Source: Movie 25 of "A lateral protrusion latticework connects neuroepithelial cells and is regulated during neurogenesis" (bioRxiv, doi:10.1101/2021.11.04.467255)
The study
The authors film the apical ends (endfeet) of neuroepithelial cells in explants of chick embryonic spinal cord, to describe their membrane protrusions and test what cytoskeleton these need.

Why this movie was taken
It is the Taxol member of a set of three (DMSO control, Latrunculin-A, Taxol). Taxol stabilises microtubules. The explant (stage HH17-18) was incubated in 10 µM Taxol for 1 hour before imaging. Scattered cells express the membrane marker pm-eGFP (shown in grey); cells between them are unlabelled and look dark. The view is en face, from the apical surface. Single panel; each frame is a maximum intensity projection of deconvolved optical sections (normally 10, spaced 0.5 µm). Frames are 5 s apart; the printed clock runs from 00:00 to 15:00 (min:s). No scale bar is visible in the first and last frames.

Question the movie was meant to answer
How do the lateral protrusions of the endfeet, and any fine filopodia on them, behave when microtubules are stabilised?

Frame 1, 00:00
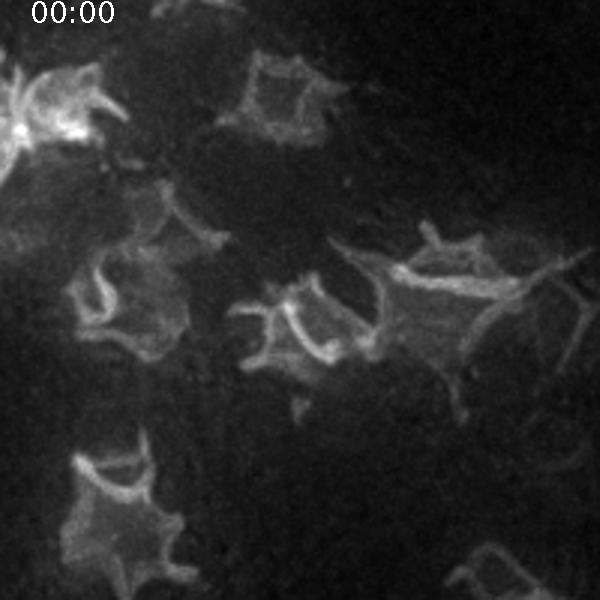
Neuroepithelial cells of the embryonic spinal cord are long and thin, and each reaches the ventricular surface with a small apical endfoot. In neuroepithelia generally, cadherin-based adherens junctions backed by actin bind the endfeet into a continuous sheet, and microtubules run along the cell's apicobasal axis and supply the apical end. These endfeet also send membrane sideways among their neighbours. Actin polymerisation would be expected to push out filopodia and sheets, while dynamic microtubules could deliver membrane or regulators and help steer or retract them. Taxol blocks microtubule turnover without removing the polymer, so the experiment asks whether protrusion needs that turnover.

After an hour in Taxol, the endfeet still carry protrusions: pm-eGFP outlines angular cells with blunt fingers and tapered spikes, mostly projecting from their corners into the territory of unlabelled neighbours. The large endfoot right of centre has several, and some cells bear broader membrane between their projections. The intense bars and arcs are probably abutting membranes of two labelled cells, or steep or folded membrane seen edge-on in the projection. Cell outlines remain intact, with no obvious general collapse. One frame cannot show whether these protrusions are growing, retracting or frozen, nor whether Taxol altered their number or shape; that requires the coming frames and the DMSO control.

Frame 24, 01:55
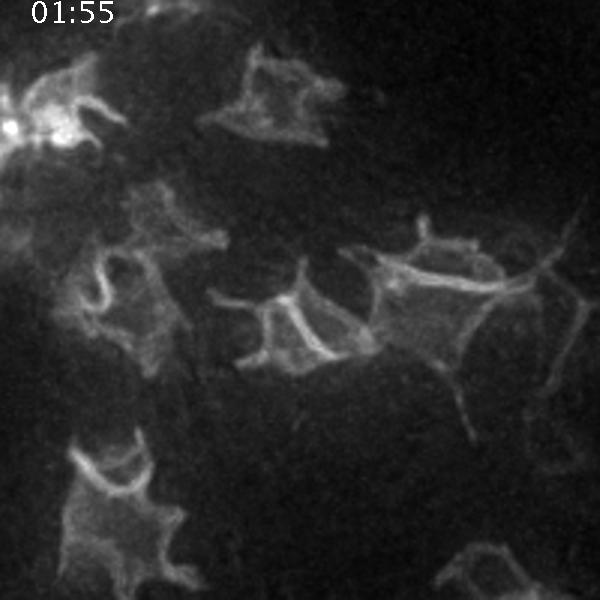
The endfeet remain actively protrusive in Taxol: their pm-eGFP-labelled processes extend, shorten and change direction within tens of seconds, so they are not frozen. The central cell's side finger draws back to a curled stub by 00:40, extends by 01:00, shortens again, then re-extends as a thinner process while a spike on its upper corner lengthens. On the large endfoot, the lower process loses its blunt tip and becomes a slender, slightly longer filament. Its far-side process shortens until about 01:15, after which a fine projection points in a new direction, either a reoriented process or a new branch.

Cell bodies and the bright bars and arcs largely hold their positions, consistent with junctions anchoring the endfeet while their edges remodel. Local actin assembly and disassembly probably drive these cycles, with little immediate need for microtubule turnover. However, neither cytoskeleton is labelled, and only the control can show whether Taxol altered rates or lengths.

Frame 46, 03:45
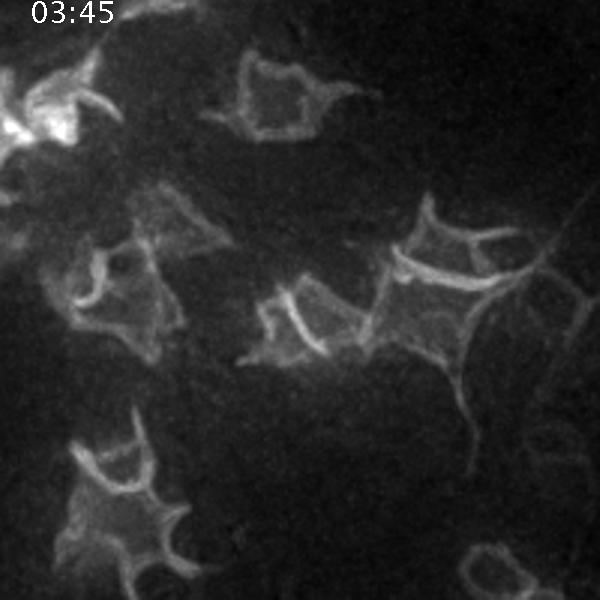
Individual endfeet now extend some protrusions while withdrawing others, so in Taxol this turnover seems to be controlled locally rather than by the whole cell. The large endfoot lengthens its slender lower process, which bends along its length; its upper spike grows on a broadening base, and its far process runs out as a straight filament to the edge of the field by about 02:35. Over the same period its spike toward the central cell thins and is gone by 03:45. The uppermost cell draws its blunt corner out into a tapered process with a fine filament by 02:50, then loses its lower corner spike.

The central cell's side finger does not simply shorten. It draws back to a stub by 02:15 and then to faint fragments; at 02:35 a detached strand lies beyond the corner, and by 02:45 it is joined to the cell again. At 03:25 its base fades while the tip stays put, and all of it is gone by 03:45. A shaft that thins, or dips out of the imaged depth, would look like this, though breakage is possible.

Fine tips emerging from broader bases suggest locally bundled actin, perhaps filopodia growing from wider protrusions. The bright arcs largely persist, so this remodelling leaves the endfoot sheet in place.

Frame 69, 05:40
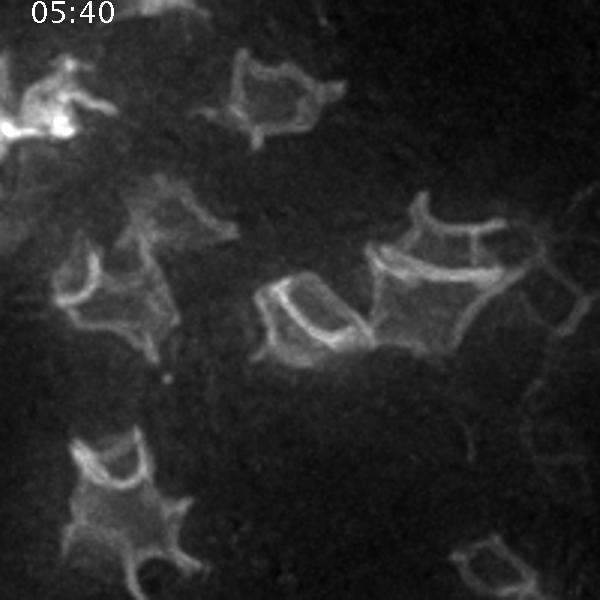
The endfeet keep turning over protrusions in Taxol, and the large endfoot loses its two longest processes unevenly along their length. Its lower process first grows further, to its longest at 04:25, then draws its tip back by about a quarter of its length within 20 s. After that the tip holds its place while the tapered base sinks into the cell and the shaft fades and beads, so by 05:40 a distal strand remains with at most a barely detectable thread behind it. The far process behaves alike: its shaft next to the cell is gone by 04:55 while an outer piece stays. After the first withdrawal, thinning of the shaft or its loss from the imaged depth fits better than steady reeling in; severing is not excluded.

The uppermost cell withdraws its fine filament into a blunt finger and by about 05:00 puts out a spike from the lower corner opposite the one that lost its spike, so protrusion has moved to another site. The large endfoot instead regrows its spike toward the central cell by about 04:40. The lower-left cell shortens its upright prong, while faint membrane between its prongs reaches nearer their tips, probably a small lamellar sheet.

The bright bars are less fixed than they first looked: the central cell's bends into a J. With membrane on both sides, they may mark the cell's own edge-on lateral membrane beneath a sideways sheet.

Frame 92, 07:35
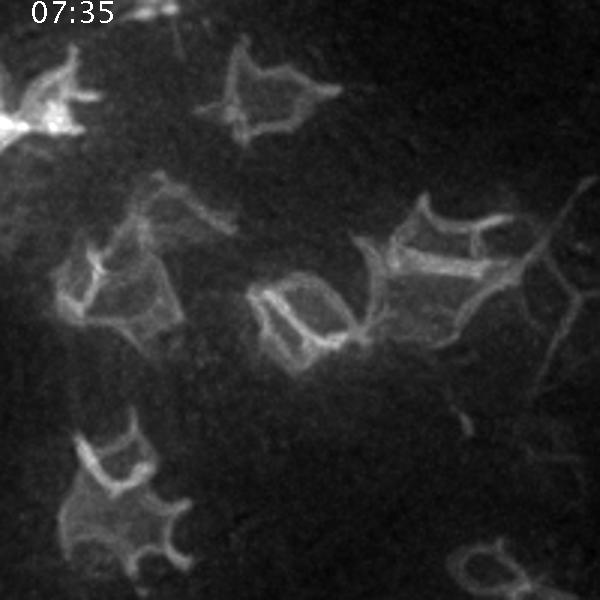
The endfeet keep building in Taxol, and the large endfoot rebuilds the far process whose shaft it had lost. The outer strand, still isolated at 05:55, is rejoined from about 06:10; the shaft carries a bright swelling at 06:25 and is continuous by 06:40, along the same line as before. Regrowth therefore probably refilled or followed a thin path that was still there. A faint Y-shaped membrane beyond it, present since the start and of unknown owner, mainly brightens along its lower arm; it may be another cell's fine processes running along the borders of unlabelled neighbours. The lower distal strand recovers too: its shaft becomes visible again from about 06:25 and its tip extends slightly to 06:55, then draws toward the cell by 07:35. A surviving thin tether is more likely than severing.

The left cell's smooth arc becomes kinked as a membrane edge from its upper end again reaches the adjoining labelled cell, suggesting local tension on deformable membrane. The lower-left cell puts out a fine bead-tipped filament from a side finger at about 06:05 and loses it by 07:05, then withdraws its long lower process to a stub while its upright prong regrows as a thin spike. Opposite behaviours within one cell again suggest local control, probably by actin.

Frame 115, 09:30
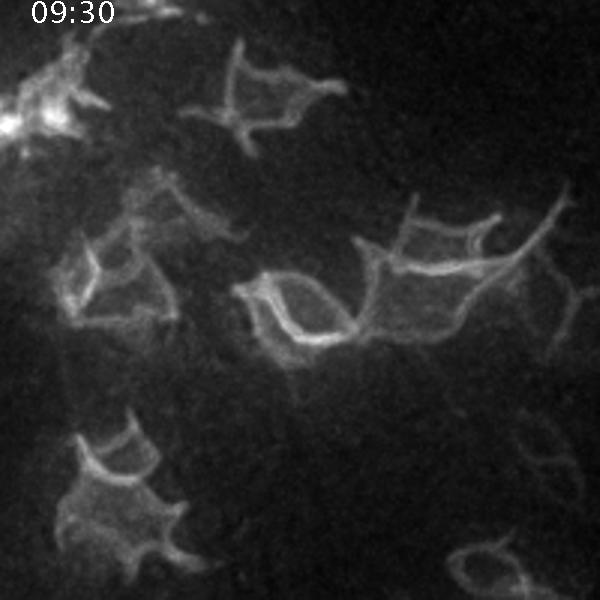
The endfeet are reusing protrusion sites: the central cell regrows a side finger at the corner that lost one by 03:45. It emerges by 07:55, stays tapered through 09:10, then is a stub by 09:30. A spike from the same cell's lower corner grows by 07:50, shrinks to a nub from about 08:20 and re-extends as a fainter thread by 09:05. This suggests that corners retain something that favours renewed actin assembly, possibly linked to junctions there, while each outgrowth keeps its own lifetime.

The large endfoot's far process draws in slightly, then holds its reach as its shaft becomes more distinct. From the base of that process a tapered spike grows out and by 08:35 crosses to the end of the Y-shaped membrane's lower arm, so that together they enclose one unlabelled space, probably a neighbour's apex; it withdraws by 09:30. The Y's lower arm has meanwhile lost its far end. The lower distal strand shifts cellward and fades, consistent with retraction, though not excluding loss from the imaged depth.

The same cell's broad, double-edged bar becomes a single thin curve running into the far process. Sloping or folded lateral membrane has probably steepened or pulled taut, which fits membrane seen edge-on better than a fixed junction. Taxol therefore still permits deformation as well as repeated protrusion.

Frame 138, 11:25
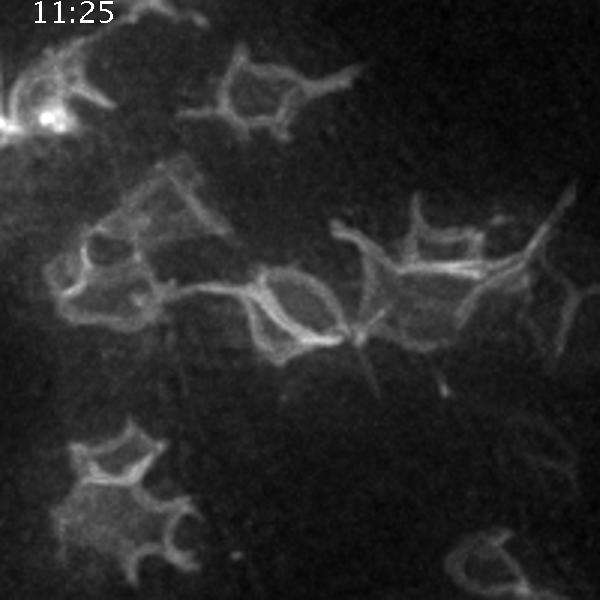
The central and left cells now reach across unlabelled territory and meet, so Taxol-treated endfeet can still make contact with labelled cells that are not directly beside them. At 09:30 the gap between them was about half the left cell's width. The central cell's side finger, a stub then, regrows by 09:50 and keeps lengthening. By 10:30 the left cell has pushed a blunt process from its facing corner, and by 10:45 the two overlap. Their continuous strand lasts to 11:25, becoming less wavy, perhaps under tension after adhesion. In the projection, however, processes crossing at different depths could look joined, and with both cells carrying pm-eGFP the boundary between them is hidden. The labelled cell above the left cell also sends down a fine process, which briefly reaches or overlies the central cell at about 11:20.

The large endfoot lengthens its spike toward the central cell into a blunt-tipped process, and a fine filament appears near their contact by 11:05. Its lower distal strand, nearly lost earlier, brightens to a bead that has shifted cellward, and by 11:25 a thin shaft joins it to the endfoot's edge, favouring retraction on a tether. The uppermost cell's side finger likewise dims at its base by 10:40 while its tip stays, then fills in again by 10:45. The same cell withdraws one lower spike as another forms at an adjacent corner, so protrusion sites are favoured but not fixed.

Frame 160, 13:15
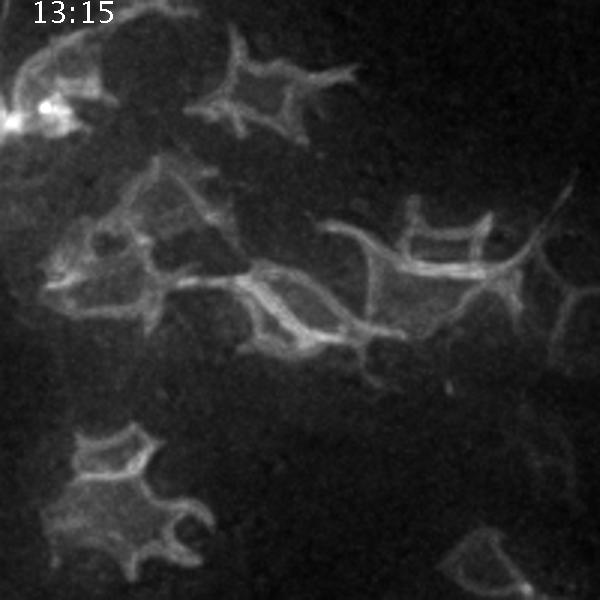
Where the left and central cells meet, they look apposed rather than fused: the central cell's bright, blunt finger ends abruptly against a thinner, dimmer bridge from the left cell at 12:00 and again around 12:40-12:50. The bridge dims most at 12:10 but never falls to background, and at 13:15 a second, finer left-cell process lies alongside the finger. Meanwhile the upper labelled cell beside the left cell frays along its edge and again sends a fine process down, which by 13:15 reaches or overlies the central cell. Contact may stabilise such links, but they remain adjustable.

The large endfoot's far process loses its shaft by 12:15, leaving its bright tip isolated but nearly stationary; by 13:15 a thin filament again spans the gap. Regrowth along an undetectably thin tether best fits, suggesting that an apparently detached tip need not be severed, though a shift in depth is possible. A spike lengthens near its base as the shaft fades. From about 12:45 a bright process also extends from the contact with the central cell along the large endfoot's lower edge; which of the two owns it cannot be told.

The lower-left cell curls a lengthening finger partly around an unlabelled space. Taxol still permits extension, thinning and bending, probably through local actin remodelling.

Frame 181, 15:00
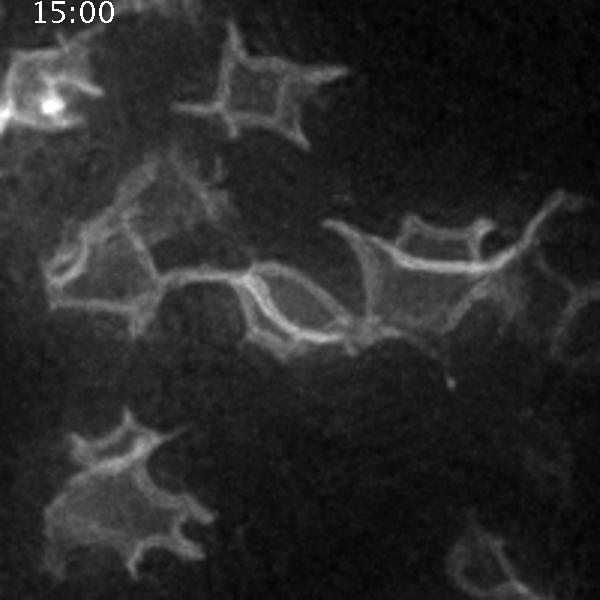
The endfeet are still remodelling at the end of the record, and contacts last unequally. The left-to-central link persists as a smooth curve, whereas the upper cell's fine process dims and is gone by about 14:20, leaving small hooked fingers at that corner. Contact alone therefore does not guarantee stability. Beside the left cell, a round unlabelled gap narrows to a slit and closes by 15:00, probably as lateral membrane spreads across it, although a neighbour's apex shrinking could look similar.

The lower-left cell's curled finger nearly closes a ring around 14:00-14:10, then opens and shortens, while its opposite corner holds out a thin new process from 13:50 to 14:45 and withdraws it by 15:00. The large endfoot's far process thickens behind a bending tip, and the spike at its base fades. Its lower distal bead almost vanishes at 14:05 and returns by 14:25; at 15:00 a faint thread runs to it from the bright process along the endfoot's lower edge. That supports a tether, although the thread's owner is uncertain where labelled membranes overlap.

Endfeet in Taxol thus keep extending and withdrawing protrusions, with fine filopodia among them, so this activity does not seem to need normal microtubule turnover. Any change in rate or length can be judged only against DMSO, and actin's role against Latrunculin-A.

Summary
Neuroepithelial cells meet the ventricle through apical endfeet, which adherens junctions are known to bind into a sheet. In Taxol, pm-eGFP-labelled endfeet kept their places while their edges remodelled throughout, each protrusion on its own schedule. The large endfoot lengthened a slender lower process until 04:25, then drew its tip back within 20 s; the shaft faded to a distal strand by 05:40, became visible again from about 06:25, and the tip later moved cellward. Its far process reached the field edge by 02:35, lost its shaft by 04:55, regrew along the same line from about 06:10, and repeated this between 12:15 and 13:15. The central cell lost its side finger by 03:45, regrew it from 07:55, shortened it, then extended again; by 10:45 it met or overlapped a process from the left cell. That link stayed unbroken to 15:00, although the finger's blunt end against a dimmer bridge suggests apposition rather than fusion. Bright lateral arcs bent and narrowed, so endfoot membrane stayed deformable. Local actin remodelling probably drives these changes, but actin was not labelled; progenitor protrusions in mouse spinal cord are actin-based (PMC11789279).

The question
With microtubules stabilised, lateral protrusions persist and keep extending, retracting, bending and regrowing, and fine filopodia-like processes still form. Comparing 00:00 with 03:45 shows growth and loss on one cell; 07:35 shows regrowth, 11:25 a new cell-to-cell link, and 15:00 activity continuing to the end. Normal microtubule turnover therefore seems unnecessary for protrusion itself.

The movie answers the question partly. It describes the behaviour clearly, but cannot show whether Taxol changed rate, length, number or lifetime without the DMSO control. Microtubules are unlabelled, so stabilisation is assumed, and stabilised microtubules could still support protrusion. Actin dependence must be judged from Latrunculin-A.

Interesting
1. Endfoot corners reuse protrusion sites, but not strictly. The central cell regrew its side finger, and the large endfoot regrew its spike toward that cell (gone at 03:45, back by about 04:40), whereas the uppermost cell replaced a lost spike at its other lower corner. Multicellular junctions may retain actin regulators. The recurrence is clear, the cause a guess; image F-actin with a tricellular-junction marker and map repeat outgrowths.

2. Processes often fade at the shaft while the tip stays, then refill. The large endfoot's lower and far processes, the central cell's finger and the uppermost cell's finger all did this. The tip may adhere while the shaft thins to a tether. I am fairly confident that most are not severed, because shafts reappeared in line with the tip; deeper, brighter stacks and laser cutting of the shaft would separate thinning from a change in depth.

3. Contacts between endfeet differ in persistence. The left-to-central link lasted over four minutes, while the upper cell's process reached or overlay the central cell briefly at about 11:20, again by 13:15, and was gone by about 14:20. Adhesion may stabilise some links selectively. Confidence is low to moderate, because projection can mimic contact; use two-colour membrane labels with N-cadherin imaging, then disrupt adhesion.

